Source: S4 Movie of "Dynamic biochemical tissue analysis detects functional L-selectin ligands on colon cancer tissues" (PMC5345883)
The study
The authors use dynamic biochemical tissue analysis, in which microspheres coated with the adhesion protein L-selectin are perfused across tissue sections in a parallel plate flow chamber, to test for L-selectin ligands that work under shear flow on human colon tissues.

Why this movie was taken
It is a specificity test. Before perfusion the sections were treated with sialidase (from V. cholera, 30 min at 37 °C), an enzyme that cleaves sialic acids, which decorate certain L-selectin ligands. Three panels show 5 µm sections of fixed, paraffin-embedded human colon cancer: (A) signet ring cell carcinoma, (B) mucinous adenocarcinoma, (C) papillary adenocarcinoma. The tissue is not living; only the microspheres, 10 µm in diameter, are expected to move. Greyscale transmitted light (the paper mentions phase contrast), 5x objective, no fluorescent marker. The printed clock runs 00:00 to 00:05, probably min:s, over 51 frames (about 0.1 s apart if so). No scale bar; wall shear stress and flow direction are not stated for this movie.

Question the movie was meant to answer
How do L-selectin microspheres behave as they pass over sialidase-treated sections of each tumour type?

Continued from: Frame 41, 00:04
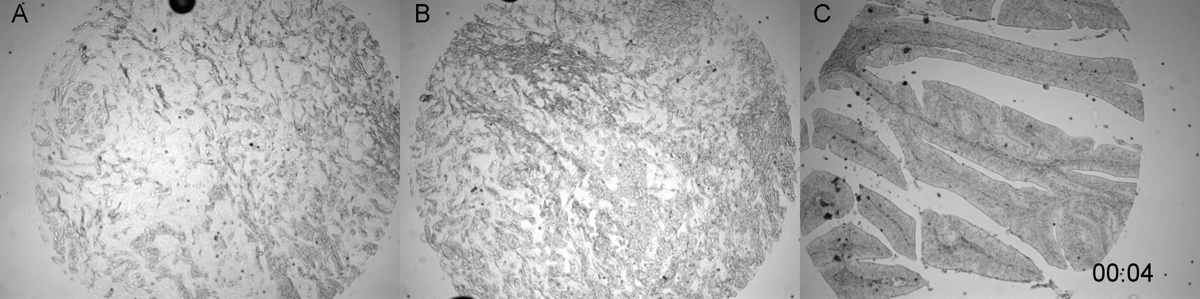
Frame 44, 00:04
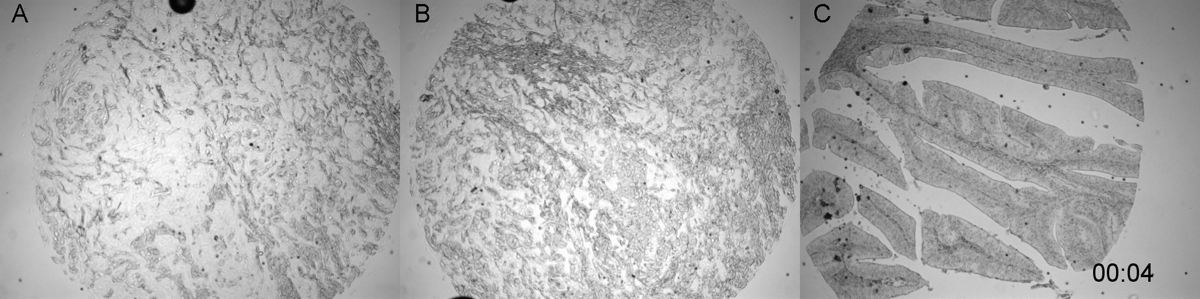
A slow L-selectin bead nears the end of its crossing of the sialidase-treated signet ring carcinoma, and it has not been held anywhere. It moves through a cluster of elongated cells at a little over two diameters per step, roughly 230 µm/s if steps last 0.1 s. It has kept close to this pace since the start of the movie, across almost the whole width of the tumour. Slower beads, at 1.4 to 1.9 diameters, have been seen on bare glass, so near-wall drag is enough to explain it, though smooth, brief bonding cannot be excluded.

Another bead starts almost touching a fixed dark body and leaves at about three and a half diameters per step, keeping this pace from pale stroma onto a cell strand. Even this close encounter does not recruit it. Two separate beads cross the loose area at about twelve diameters, their spacing unchanged; independent bonds should have shifted one relative to the other, though both probably ride high. A fourth repeats seven diameters three times.

Few lasting ligands therefore seem exposed, and the fixed bodies gain no bead.

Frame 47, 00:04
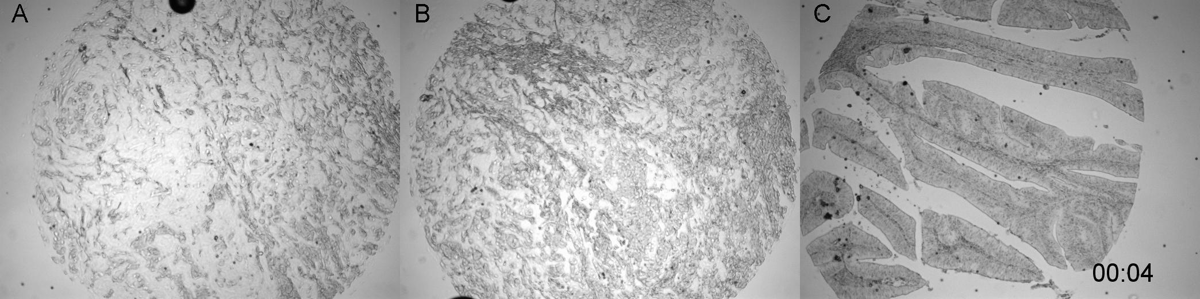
The sialidase-treated mucinous tumour now meets a slow joined pair of L-selectin beads, and even two coated surfaces moving near the wall are not captured. The earlier pairs moved fast and probably rode too high to test the tissue. This one advances about three diameters in each of three steps over loose strands, while its axis turns between steps. A pair bound by one bead should have lagged or swung about that bead; steady travel with turning is more like free tumbling in shear. A second pair follows almost the same path at about eleven diameters and closes in on it, so the difference probably reflects height rather than local ligands.

Two single beads also pass from dense cells into looser tissue at about three and six and a half diameters per step, neither changing pace measurably. The fixed body beside their path gains no bead. Few lasting ligands seem exposed, though sub-step bonds remain possible.

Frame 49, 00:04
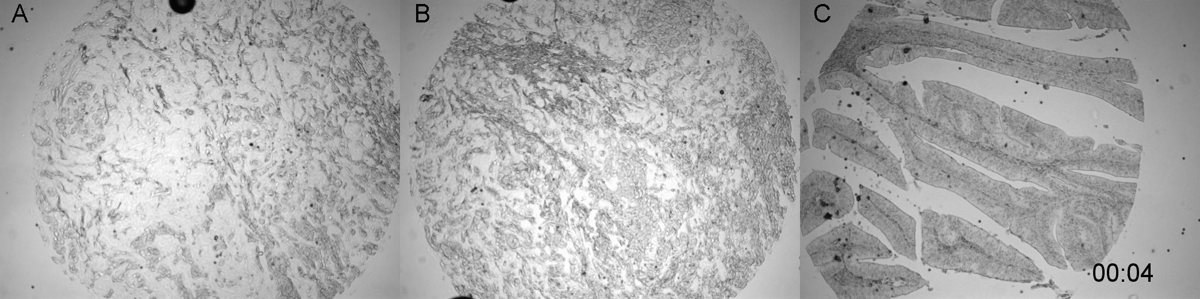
The sialidase-treated mucinous tumour still holds neither joined pair of L-selectin beads, and the fast pair now overtakes the slow one. The slow pair keeps to about three diameters per step over the loose strands. The fast pair comes up behind at about eleven, appears side by side with it, then separates ahead; constant steps on both sides of the meeting make this identity most likely. The pairs neither join nor visibly disturb each other, so the fast pair probably passes above the slow one. This supports height in the flow, rather than local ligand density, as the source of the two speeds.

A large single bead repeats just under three diameters while crossing looser tissue, and others repeat about seven, eight and eleven. None pauses, and the fixed bodies gain no bead. Lasting ligands therefore still seem scarce, although tethers shorter than a step could be missed and this movie has no untreated control.

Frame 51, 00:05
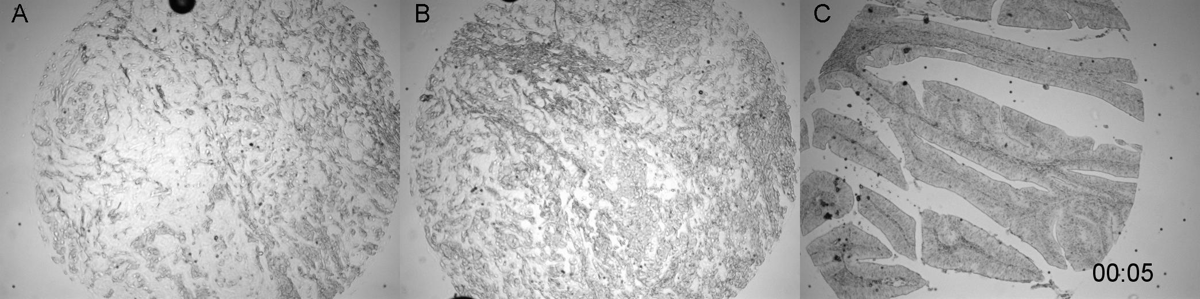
The sialidase-treated signet ring carcinoma lets L-selectin beads skim close to its fixed bodies without recruiting them, and the movie ends with no followed bead captured in any tumour. In the pale loose area, one bead starts almost touching a small fixed body and leaves at about four and a half, then five diameters per step. A neighbouring bead, probably nearer the wall, repeats about three diameters.

Over the cellular stroma, a bead moving about seven and a half diameters slips beneath the fixed pair unchanged, and another passes at ten. A denser body repeats nearly eight, looking elongated only midway, as two joined beads turning in shear would.

Together, the three tumours probably expose few ligands able to hold beads under flow after sialidase. Untreated sections are absent here, but in the study's companion movie of the same tumour types without sialidase, many L-selectin beads creep at tens of micrometres per second or less. Beads coated with a control antibody mostly stream past. The contrast fits sialic acid-dependent ligands, although magnification and perhaps flow differ. Bonds shorter than a step, and the brief slowings at edges and fixed bodies, remain unresolved.

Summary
In other systems, L-selectin catches leukocytes through brief bonds with sialylated, fucosylated and often sulfated glycans, and rapid bond turnover produces rolling. Here coated beads replace the leukocyte and fixed, sialidase-treated tumour sections replace the vessel wall, so only residual glycans can hold a bead. From 00:00 to 00:05 no followed bead was captured, and no bead landed or left among the fixed bodies. Most beads kept their own steady step; some slow ones did so across nearly a whole section of each tumour type. Pace was not always constant, however. A few slow beads were briefly braked at fixed bodies or tissue edges: in the mucinous tumour around 00:01, and in the papillary tumour at 00:01 (including a near-stop of about one step), 00:02 and 00:03. All moved on within a few steps, several of them faster than before. At the upstream signet ring margin, slow beads sped up from 1.6 to 2.0 diameters per step on glass to about three or more on tissue (00:02, 00:03). Height above the wall, changed by the relief of the section, probably sets most of these speeds.

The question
After sialidase, the L-selectin beads pass over all three tumour types at fluid-like speeds without sustained rolling or arrest. The movie answers this clearly. The best evidence is the long slow tracks, the lack of any acceleration at the mucinous (00:01) and signet ring (00:02) downstream margins, and the absence of any bead remaining nearly stationary for three frames. In five-second stretches of the study's movie of the same tumour types without sialidase, such creeping or held beads were common in signet ring and papillary tissue and fewer in mucinous. Control antibody beads showed almost none. That supports sialic acid-dependent ligands. The comparison is across movies at different magnification, and wall shear stress is not stated here, so it is not a paired test. Bonds shorter than a step, or fast smooth rolling, could still escape detection.

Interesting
First, the brief slowings. A bead nearly stopped on a fixed body at a papillary cleft lip (00:01), and others fell to 1.0 to 1.7 diameters per step at cleft edges or fixed bodies. They are certain as events; their cause is not. Collision is favoured because they occur at obstacles, some beads detour, and several then travel faster, as if lifted. Weak bonds remain possible. High-speed tracking with and without EDTA, which removes the calcium selectins need, and with control-coated beads, would separate these.

Second, free beads on bare glass moved as slowly as 1.4 diameters per step, and tissue edges could speed beads up. Slow travel alone is therefore poor evidence of binding, and section relief may bias rolling measurements. Beads on bare glass beside a blank step of known height would test this.

Third, dark bodies stayed fixed on fronds, in clefts and in the other tumours throughout. Their immobility is certain, their identity is not: pigment, debris, nonspecifically stuck beads, or beads held by sialidase-resistant ligands. Imaging before perfusion, then fluorescent beads and an EDTA wash, would identify them.

